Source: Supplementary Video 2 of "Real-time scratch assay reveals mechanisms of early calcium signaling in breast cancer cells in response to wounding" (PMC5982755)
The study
The authors scratch confluent monolayers of human breast cells with a motor-driven, blunt glass pipette while imaging on a confocal microscope, and ask how intracellular calcium behaves after mechanical wounding and what controls it.

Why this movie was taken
It is the basic scratch assay on MCF-7 breast cancer cells, without drug treatment. The file number could also fit the next video in the series (cells pre-treated with thapsigargin, which depletes internal calcium stores), so the treatment is not fully certain. Left panel: Fluo-4, a calcium-sensitive dye (green, brighter when cytosolic calcium rises). Right panel: transmitted light, same field; the large dark shape is the glass pipette, moved along the horizontal axis. Small red specks in this panel are not explained for this movie; the study uses propidium iodide (marks damaged membranes) in some experiments. 200 frames, 2 s apart; the printed clock reads minutes:seconds, 00:00 to 06:38. Scale bars 200 µm.

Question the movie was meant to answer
Does intracellular calcium change when the monolayer is scratched, and if so where, when and for how long?

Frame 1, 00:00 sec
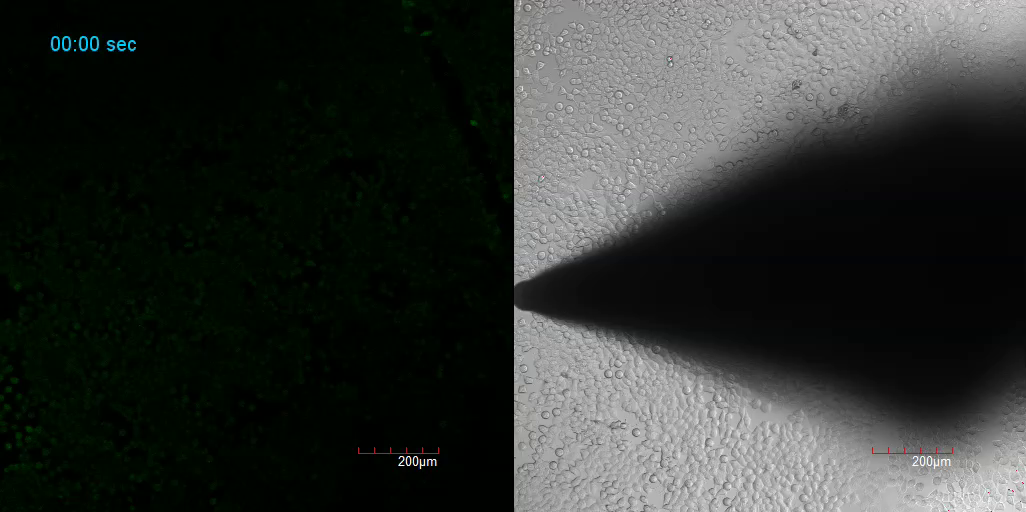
MCF-7 cells, an epithelial-like breast cancer line, form a near-continuous sheet here, with rounded cells and some open gaps among the flattened ones. A resting cell keeps cytosolic calcium near 100 nM, roughly ten-thousand-fold below the medium, because pumps push calcium out across the plasma membrane and into the endoplasmic reticulum. Those two gradients give a wound two possible sources: entry through torn membranes or opened channels, and release from internal stores, typically through IP3 receptors. In other epithelia, damaged cells also leak ATP, which activates purinergic receptors on neighbours, and gap junctions can pass signals onward. The scratch will test whether calcium rises only in injured cells or also in intact cells farther away, and how quickly they clear it.

For now the sheet is largely at rest: Fluo-4 is uniformly dim, with no wave or band of activated cells. A cluster near the pipette tip's side of the field is modestly brighter, which could mean higher resting calcium, heavier dye loading or slight disturbance by the tip; one frame cannot separate these. A dark strip with a few brighter cells along its border, far from the tip, is probably a pre-existing cell-free gap. If these cells had received thapsigargin, their stores would already be depleted, and this dim baseline does not rule that out.

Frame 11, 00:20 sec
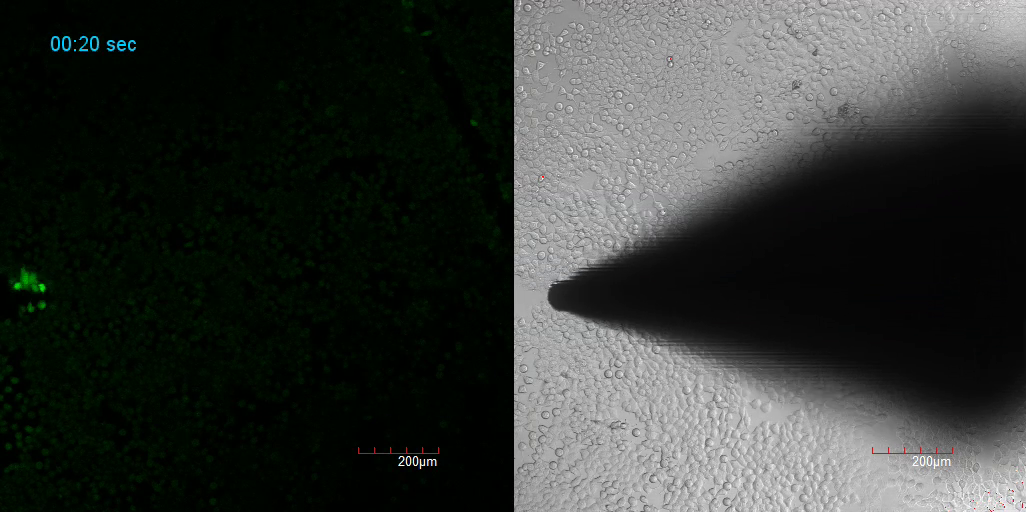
The first injured cells flood with calcium almost as soon as the pipette moves. The sheet stays at baseline until the tip starts dragging at about 16 s. By 20 s the tip has advanced roughly 90 µm, and Fluo-4 is intense in a tight group of cells on both sides of its path, more on one side. That delay of at most about 4 s, together with the contact-zone location, suits calcium pouring through torn or stretched membrane, possibly joined by mechanosensitive channels and store release. Entry alone could produce it, so it does not settle the thapsigargin question.

Cells more than a few cell widths from the path remain dim, so no signal has visibly spread to distant neighbours yet. Behind the tip lies bare substrate, though a dark patch was already there in Fluo-4, so not all of it need be newly stripped. The modestly bright cluster beside the path has barely changed, which makes it part of the baseline rather than a response to scratching.

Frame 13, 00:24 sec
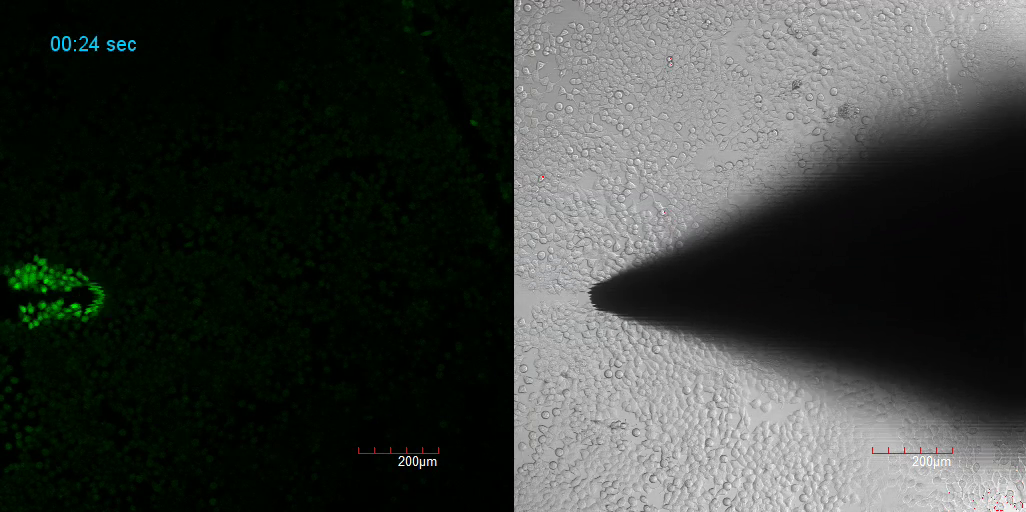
The calcium response is now reaching cells beyond the pipette's direct path. The tip advances about 100 µm in 4 s, and Fluo-4 brightens alongside it, forming a rim of high-calcium cells around a newly cleared track. A crescent of cells against the leading side of the glass is also bright. Their comb-like outlines match the tip's scan distortion, suggesting the glass is pushing them along, so compression and strain probably activate cells before they are torn away.

Beside the stretch scratched first, the active band has widened by about 35-45 µm on each side. This delayed recruitment, roughly 10 µm/s, hints at a signal moving between cells, perhaps leaked ATP or gap-junction messengers, though slower calcium entry in strained cells could look similar. It weakens a purely membrane-tear explanation but does not yet prove store release.

Cells activated at 20 s have not visibly returned to baseline, while distant cells stay dim.

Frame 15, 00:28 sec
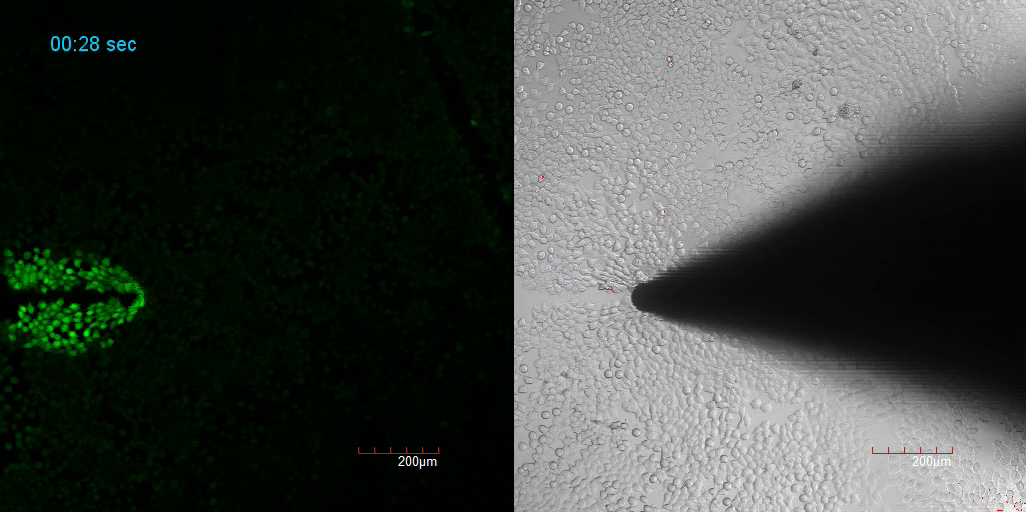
Calcium keeps spreading outward through cells the glass has already left behind, which strengthens the case for a relayed signal over direct tearing. Beside the first-scratched stretch, the high-Fluo-4 band widens by roughly 60 µm in 4 s on one side and about 20 µm on the other. Many recruited cells lie several cell widths from the cleared strip and look undisplaced. ATP leaking from damaged cells is a plausible messenger, with gap-junction transfer an alternative. The band tapers toward the moving tip, as expected if each position has had less time to signal.

The tip advances another 100 µm or so, and the crescent of bright cells moves with it, hugging the glass. Calcium at the front therefore follows direct deformation, not a signal running ahead of it.

First-activated cells remain bright, so clearance has not visibly caught up. New specks appear at the wound margin, but they sit on the most refractile points and also occur elsewhere, so they may be saturated transmitted light and not a sign of damaged membrane.

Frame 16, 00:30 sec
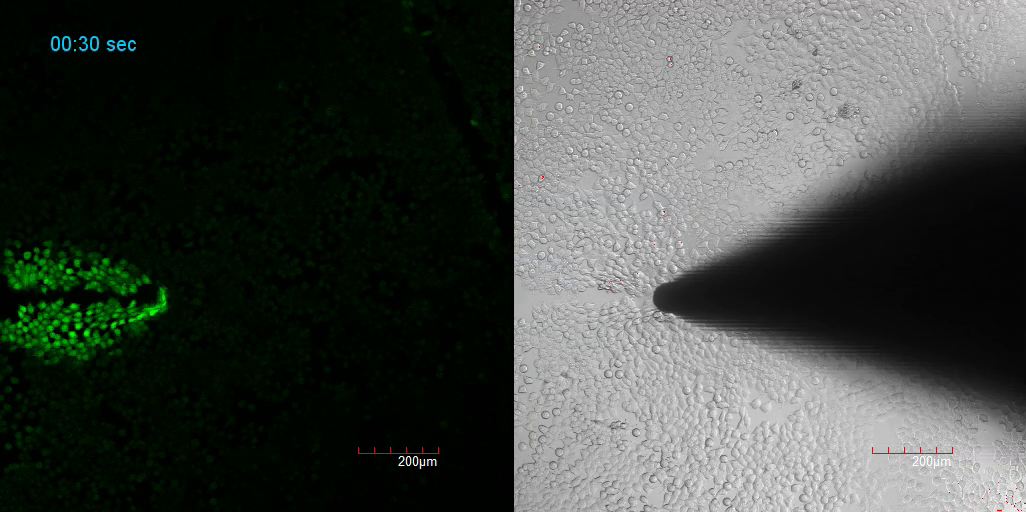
Two calcium responses now run at different speeds: immediate activation at the glass, and a slower spread through the sheet behind it. The tip advances about 55 µm in 2 s (roughly 27 µm/s), while the high-Fluo-4 band beside the older track has widened since its first appearance at an average of about 8 µm/s on one side and 13 µm/s on the other. A relayed signal slower than the pipette would trail it as a wedge, which is the shape seen, and cells well ahead of the tip stay dim. The spread has been consistently faster on one flank, so the two sides of the sheet differ in how readily they pass or receive the signal, or in how hard they were disturbed. Diffusing ATP or gap-junction relay both remain possible.

At the contact zone, cells along one flank of the tip are very bright and drawn into streaks, and transmitted light shows crowded, elongated cells there. They are probably being sheared and compressed, favouring calcium entry through damaged or stretched membrane. The earliest responders still stay well above baseline.

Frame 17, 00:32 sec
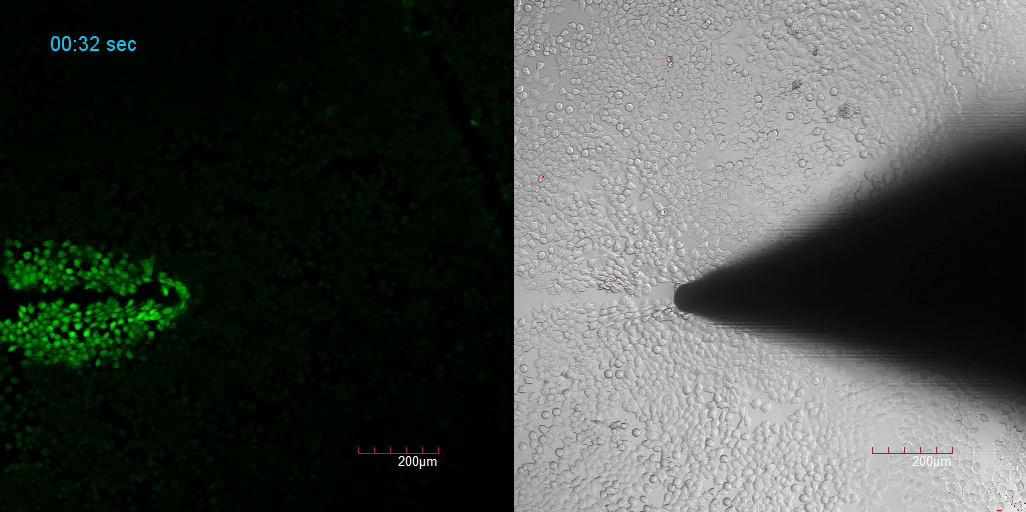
Calcium spread is now uneven: cells beside the newest stretch of wound are catching up, while the front beside the oldest stretch is slowing. The tip advances about 50 µm, and Fluo-4 brightens outward along the recently passed stretch, filling in the wedge. Beside the first-scratched stretch, the band's edge moves only about 5 µm on either side, roughly 140 µm from the track on one flank and 175 µm on the other. That fits a messenger such as ATP weakening as it diffuses and is degraded, or a gap-junction signal losing strength, but 2 s is too short to call it a limit.

At the glass, high-calcium cells now wrap around the contact zone as an arc instead of lining mainly one flank. Cells are probably being pushed ahead and sideways, with calcium entering through strained or torn membrane. A new speck on a rounded cell against the glass could be a bright refractile point as easily as membrane damage. The earliest responders remain bright, only slightly below their peak.

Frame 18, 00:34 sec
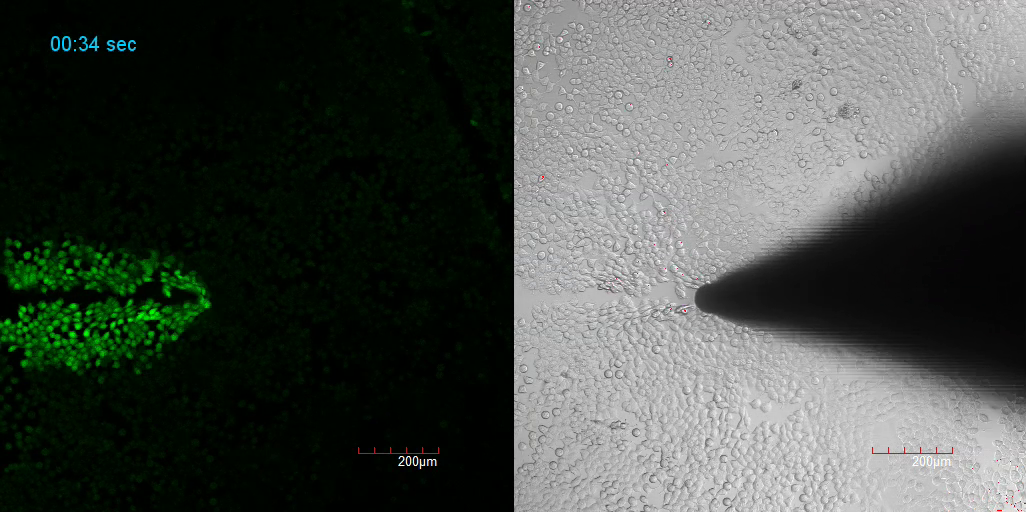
The pipette is shedding the cells it had bunched up, leaving sheared cells along the wound edge. As the tip moves about 50 µm, the high-calcium arc that curved around the contact zone becomes a narrow, pointed front. A strand of bright, stretched cells now trails along one flank, probably torn partly free and dragged. On the other flank, a distorted clump that had been pressed against the glass is left at the wound edge. This is where membrane tearing is most likely, but nothing in the frame reports it directly. The specks that appear among these cells sit on their steep, refractile edges, where transmitted light can saturate, and many bright Fluo-4 cells have none.

Calcium keeps rising outward beside the newly passed stretch, while the front beside the oldest wound advances only about 5-10 µm. This supports slowing of the relayed signal, whether through ATP dilution or weakening gap-junction transfer. Cells well ahead stay dim, and early responders remain bright.

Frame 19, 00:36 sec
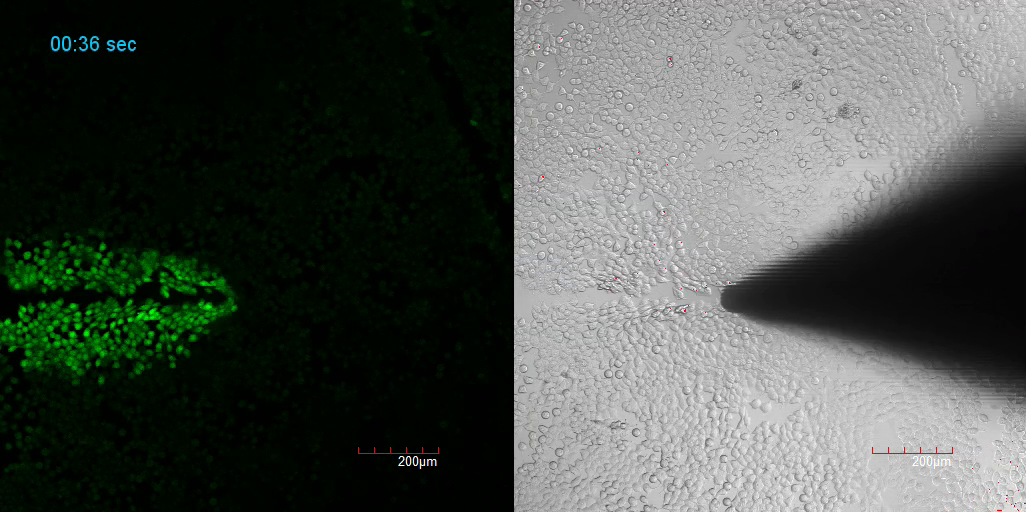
Calcium activation is catching up along the stretch scratched a few seconds ago, while the sheet beside the oldest wound recruits only a few more cells at its outer edge. The tip advances about 65 µm, and intact-looking cells beside the recently passed track brighten outward by up to roughly 30 µm on one side and 60 µm on the other. This keeps the wedge trailing the glass and supports a signal travelling through the sheet after contact. Diffusing ATP and gap-junction relay would both produce it.

The bunched cells have come to rest as a clump at the wound edge behind the tip, still high in calcium, while a thin line of bright cells outlines the new contact zone. Cells ahead stay dim.

Specks persist among the sheared cells, but some in undisturbed areas appear or vanish within 2 s, too fast for dye bound to nuclear DNA, so they are poor evidence of membrane damage. Early responders remain well above baseline.

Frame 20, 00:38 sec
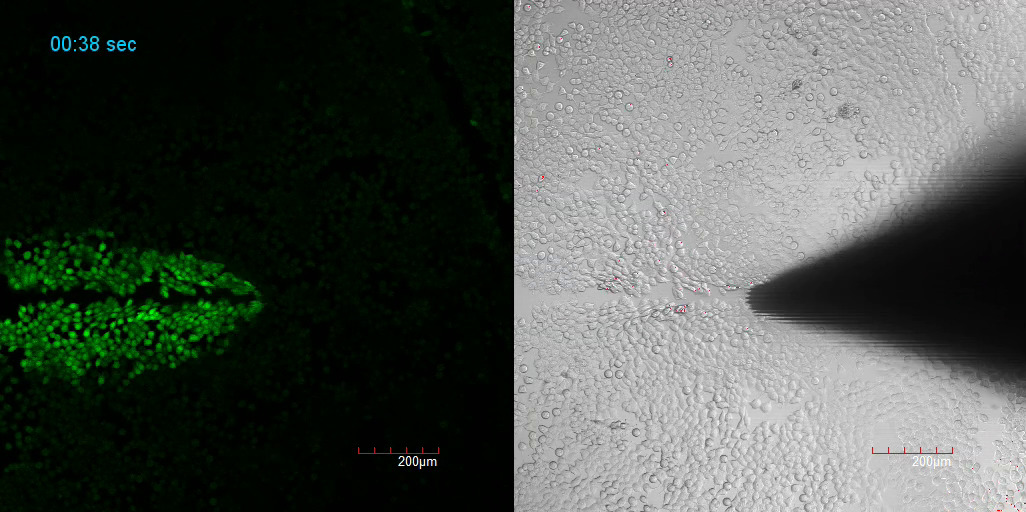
The two-speed response continues: calcium rises at once where the glass deforms cells, then spreads sideways through cells it has already passed. The tip advances about 70 µm and the Fluo-4 front keeps pace, still ending in a narrow point at the contact zone, with cells ahead dim. Behind it, cells along the recently scratched stretch brighten outward, by up to about 40 µm on one side and less on the other, while the edge beside the oldest wound moves only about 5-10 µm. Repeating this pattern at a new location favours a signal that starts at the injury and slows with distance, though diffusing ATP and gap-junction relay still cannot be separated.

One flank of the fresh wound carries a thin, drawn-out strand of cell material, probably sheared by the glass; whether its membranes are torn is not shown.

The first-hit cells are still far above baseline about 20 s after contact, but have already dimmed by roughly a fifth from their peak. Cells recruited just after them are essentially still at their maximum.

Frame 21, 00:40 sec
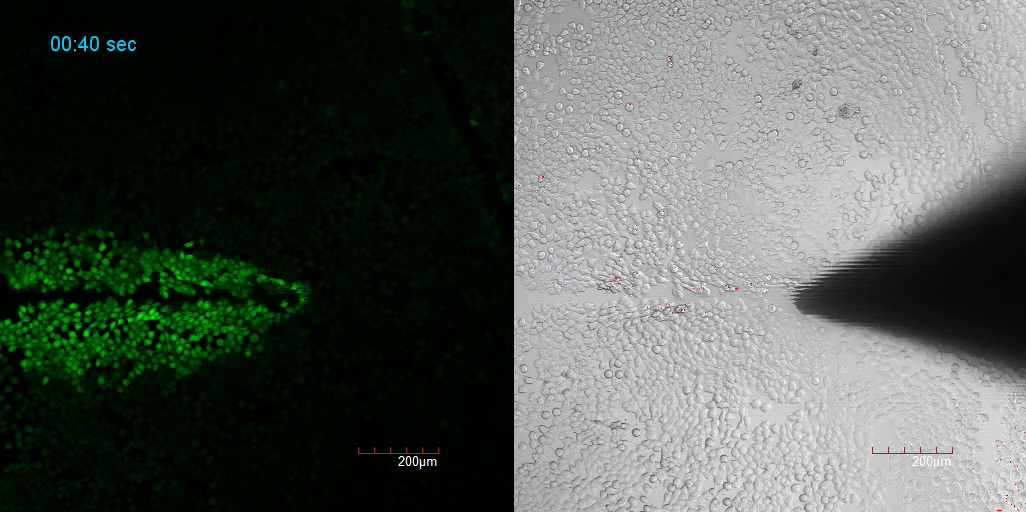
Calcium activation at the glass keeps pace even as the pipette speeds up, while the sideways response does not. The tip covers about 120 µm in 2 s, nearly twice its recent step, and Fluo-4 is already high around the new contact zone. Along this newest stretch, however, only a thin rim, about one or two cells deep, is bright on either side of the track. The wedge has become longer and sharper, as expected if direct deformation triggers calcium entry within 2 s and a slower signal recruits the cells behind. Leaked ATP or gap-junction relay could still carry that second step.

Slightly farther back, the band widens modestly; beside the oldest wound its edge creeps outward by about 10 µm. The fresh track is largely bare, with a frayed strand of cell material along one flank, probably torn by the glass. Cells ahead remain dim. The first-hit cells have lost roughly a fifth of their peak signal, so slow clearance has begun there, although they remain far above baseline.

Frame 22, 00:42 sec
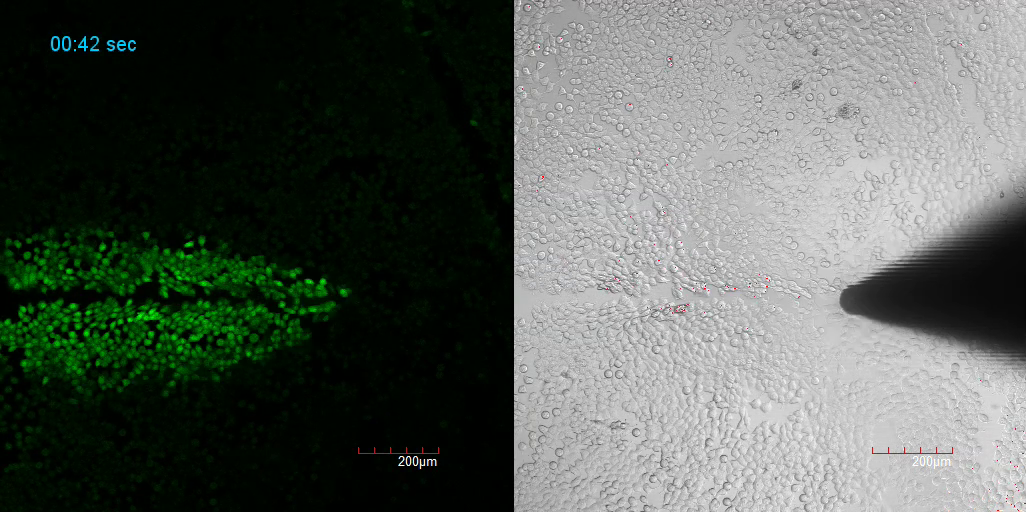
Calcium is spreading sideways fastest in the newest part of the wound, just after the glass passes. Along the stretch that had only a thin active rim 2 s ago, cells on both flanks are now bright several cells deep, and the edge has moved outward by roughly 30 µm on one side and 70 µm on the other. That is faster than the average 8-13 µm/s measured beside the first-scratched stretch. Fast spread near fresh injury and a nearly still edge beside the oldest wound fit ATP diffusing and weakening from the track, though strain, fluid stirred by the quicker pipette or gap-junction relay could contribute.

The tip advances another 110 µm or so, again with activated cells at its contact zone and dim cells ahead. Cells in the frayed strand now lie as a loose, high-calcium cluster along one flank. Several new specks sit on their refractile spots, so optical saturation is a serious alternative to membrane damage. The first-hit cells continue to dim slowly, to about three quarters of their peak.

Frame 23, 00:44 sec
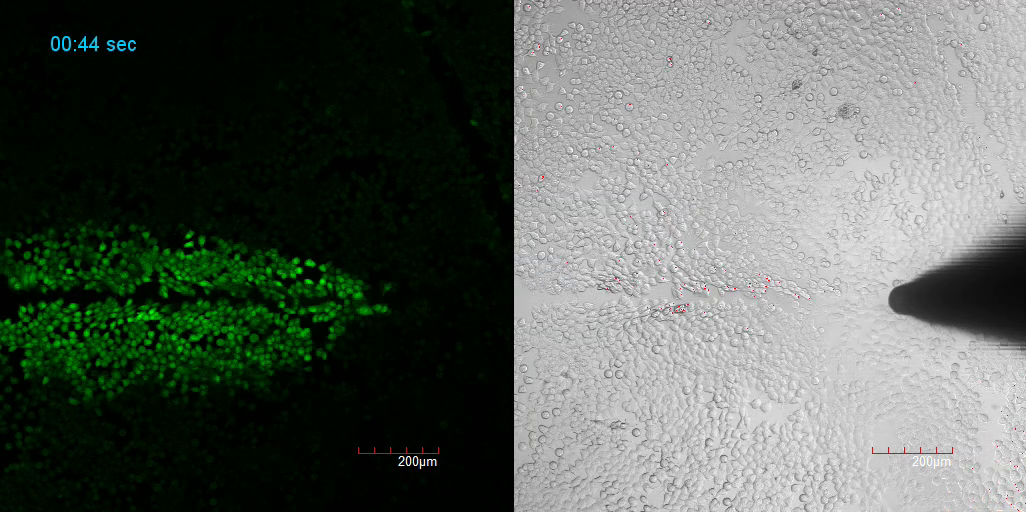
Calcium signalling repeats its sequence along the newest stretch: a narrow response at the glass, then recruitment of cells to the sides. The tip advances about 115 µm, but only a thin string of a few high-calcium cells reaches its contact zone. The glass is crossing flat, sparsely occupied substrate, so it probably deforms fewer cells here. Just behind, Fluo-4 rises outward by roughly 30-40 µm on one flank and 50 µm or more on the other, keeping up the fast early spread.

Some newly recruited cells near the outer edge are as bright as cells bordering the wound. That suggests each cell mounts its own strong response, perhaps store release triggered by ATP or a gap-junction messenger, rather than sharing out a diluted calcium load, although dye loading varies. A sharp break in the band on one flank coincides with a cell-poor patch, so it probably reflects missing cells rather than blocked signalling.

Beside the oldest stretch, the edge has stalled and recovery has started: relayed cells there have lost about a fifth of their peak signal, having peaked near 00:32-00:36. They are still bright, so clearance has only begun. Distant cells stay dim.

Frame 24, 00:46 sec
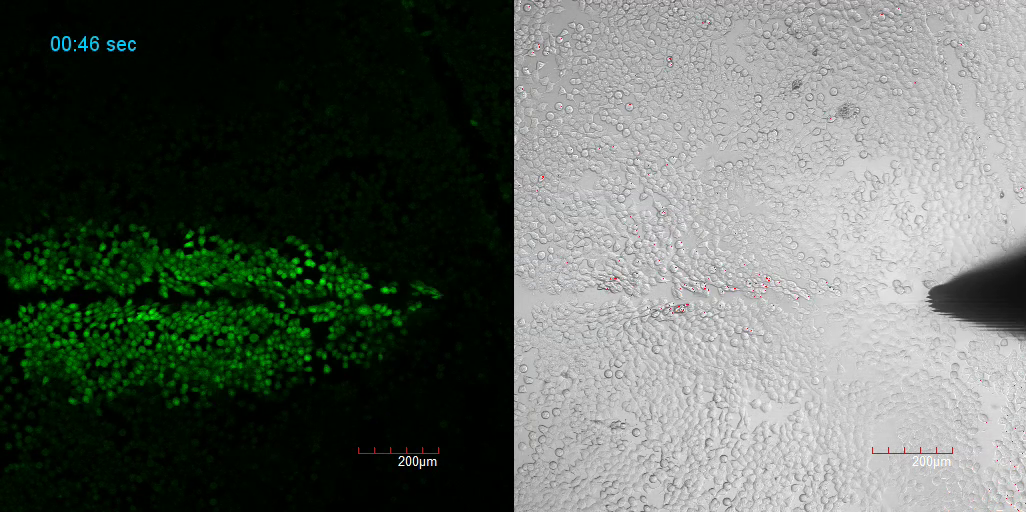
Calcium is rising in discrete patches along the newest wound because the glass is crossing scattered cells instead of a continuous sheet. As the tip advances about 100 µm, a small group of cells at its leading flank turns bright and looks drawn out, while cells farther ahead stay dim. A largely dark break separates this group from the main band, matching nearly bare substrate. Calcium entry through strained or torn membrane can therefore start at the glass without a continuous row of activated cells leading up to it.

A little cluster of rounded cells, partly hidden by the tip 2 s ago, now sits uncovered in the bare stretch. They kept their attachment, yet Fluo-4 in them has jumped within 2 s to among the highest levels in the field. Close passage of the glass is thus enough for a strong response without tearing cells away, though rounded cells also look brighter because they are thick.

Just behind, cells beside the track brighten outward by roughly 30-70 µm, including around the cell-poor patch. Diffusing ATP could bridge such gaps, but cell contacts around the patch could too. Relayed cells beside the oldest stretch keep dimming, to about three quarters of their peak.

